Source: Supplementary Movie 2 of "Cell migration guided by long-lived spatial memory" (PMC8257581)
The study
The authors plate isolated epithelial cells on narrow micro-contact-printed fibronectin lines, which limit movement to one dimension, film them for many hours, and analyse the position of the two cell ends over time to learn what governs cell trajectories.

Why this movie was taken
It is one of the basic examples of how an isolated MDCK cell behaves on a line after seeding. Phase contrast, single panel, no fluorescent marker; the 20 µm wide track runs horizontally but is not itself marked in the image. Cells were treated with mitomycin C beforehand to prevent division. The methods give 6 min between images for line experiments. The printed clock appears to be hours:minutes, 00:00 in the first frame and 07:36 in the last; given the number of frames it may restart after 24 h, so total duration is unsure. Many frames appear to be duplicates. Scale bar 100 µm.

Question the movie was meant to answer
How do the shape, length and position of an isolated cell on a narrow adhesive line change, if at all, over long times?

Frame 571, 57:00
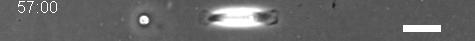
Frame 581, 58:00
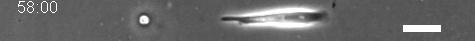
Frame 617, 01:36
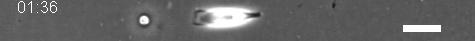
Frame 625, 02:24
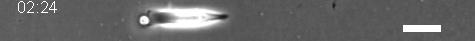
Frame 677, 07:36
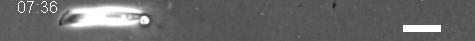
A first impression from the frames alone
The front slows several-fold within one excursion as it passes from visited to unvisited track. Seen: over already visited track the front advances at about 1.7 µm/min (clock 01:36-02:00). After it crosses its earlier closest limit its net advance falls to about 0.5 µm/min (02:24-03:36) and then to about 0.3-0.4 µm/min (03:36-07:36, including a partial retraction). The excursion still carries the front about 110 µm past the small body, far beyond the usual 5-20 µm overstep. Inference: this is a within-cell test of track history, with slow protrusion on naive ground. It also shows that the cell can sometimes escape instead of turning. The aborted reversal, high cell tension and the small body confound the reading.

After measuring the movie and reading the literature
Front slows modestly at frontier, then cell stalls
In the one excursion (of one cell) that went far onto new track, the front first advanced there at about 1 micrometre per minute, roughly half its best earlier speed, and most of the much slower progress came later, from a stall and a stretched phase with both ends active; whether the new ground caused this is untested.

This rests on one excursion of one cell. Its cause cannot be tested here: no other excursion goes beyond 22 µm of new track, a small body lies at the crossing, and the movie has no polarity marker.

An isolated MDCK cell shuttles along its adhesive line with growing swings. In its last seven hours it leaves the stretch it had occupied and passes the body. The first reader saw the front slow several-fold as it moved from visited to unvisited track.

The slowing is real, but its shape differs. With the scale corrected (the printed bar disagrees two-fold with Movie 5), the front peaks near 2 µm/min about 100 µm before the old limit, falls to 1.3 just inside, and runs at 0.8 to 1.15 over the first 50 µm outside. The reader's 0.5 µm/min for 02:24 to 03:36 comes from ending on a retraction. The strong slowing begins 50 to 60 µm beyond the limit: the front stalls, the other end pushes outward, the cell stretches, and when the rear retracts the front reaches 0.93 on new track.

I infer an aborted reversal, about 55% likely as the main account. Inside visited ground the front is about three times slower when the rear also pushes outward, and slower when the cell is longer. At similar length the polarised front outside averages 0.77, against 0.89 to 1.01 inside.

Several measurements speak against me. Polarised intervals beyond 60 µm still average only 0.40 (nine intervals), mostly at lengths over 150 µm with no inside comparison. In 12 of 12 earlier excursions after 26 h the front was slower outside its old limit, although each then turned, so protrusion on fresh ground and turning cannot be separated. Length-matched groups are small and intervals overlap in time. The body is not excluded: one cell on a conditioned track elongates near particles while its front falls from 2.7 to 1.5 µm/min, which also shows that slowing is not unique to fresh ground.

The source paper covers the substance. Fig 3a shows this trajectory over its footprint, and Supplementary Fig 7 plots its velocity beside footprint values, including the late slow phase. The paper reports inward acceleration at footprint edges, higher speed on conditioned substrates and reversals resembling static spreading. Fig 4 and several supplementary figures were not opened. What I did not find there is front speed against distance past the edge. A test would compare polarised intervals at matched length in many cells, away from debris.

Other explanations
A. Fresh ground directly slows protrusion several-fold (first reader). For: earlier excursions go from 1.14-1.33 (100 to 10 µm inside) to 0.85 in the last 10 µm, 0.32 at 0-10 µm outside (n=47) and 0.23 at 10-25 (n=18); 12 of 12 runs slower outside; the last run also stays slow at +58 to +90 µm, including polarised intervals; cells are faster on conditioned substrates. Against: the earlier runs turn there, so deceleration before a turn is mixed in; the one continuing run holds 0.82-1.15 for 50 µm and ends at 0.93 on new track; at like length polarised speed is little different (0.77 outside at 112-129 µm, n=7; inside 1.01 at 100-120, n=12, and 0.89 at 120-150, n=7). About 20% as main cause.

B. The small body. For: contact coincides with the crossing (02:12-02:36) and the cell lies over it through the slow phase. In Movie 5 one conditioned cell elongates beyond 100 µm with a trailing tail near particles and its front falls from 2.74 to 1.54. Against: slowing starts before contact; the front is no slower just past the body (0.99-1.15). A later drag is not excluded. About 10%.

C. Cell length or tension. For: inside, polarised speed falls from 1.46 (40-80 µm, n=24) to 0.89 (120-150 µm, n=7), which can account for most of the drop at the crossing without track history, as the cell lengthens from 59 to 126 µm. Against: at 112-129 µm the speed ranges from 1.15 to 0.16. About 15% as main cause, likelier as contributor.

D. Tracking artefact: excluded as whole cause by hand-read fronts, though the body can distort automatic edges.

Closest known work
Nearest opened: PMC8257581 (source). Same cell and slowing, as centre velocity and acceleration against footprint; what is left is only the front-end description of one excursion (modest drop, then stall and bipolar stretch). PMC11062138 (review, passages opened): moving and spread states and transitions between them on 1D lanes, and a summary of the footprint work; no speed step at a footprint edge in those passages. PMC5695906 (passages opened): fly hemocytes without laminin move more slowly with altered lamellipodia; in vivo, no visited-edge test. PMC3341393 (abstract opening only): deposited laminin-332 matrix suppresses keratinocyte migration, opposite sign. PMC11145245 (Perez Ipiña et al., title seen; could not be opened): possibly the closest model, unread.

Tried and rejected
Printed scale bar as absolute scale (half the length shown in Movie 5 for the same recording). First segmentation, which stuck to the body halo, replaced by a check with the body down-weighted and hand-read fronts. Pooled speed against distance as proof of rival A, since those runs turn at the edge. Movies 3 and 4: tracking failed or glitched, so no result either way. The value 18.94 for conditioned frames 117-125 in a check is a tracking glitch and not used.

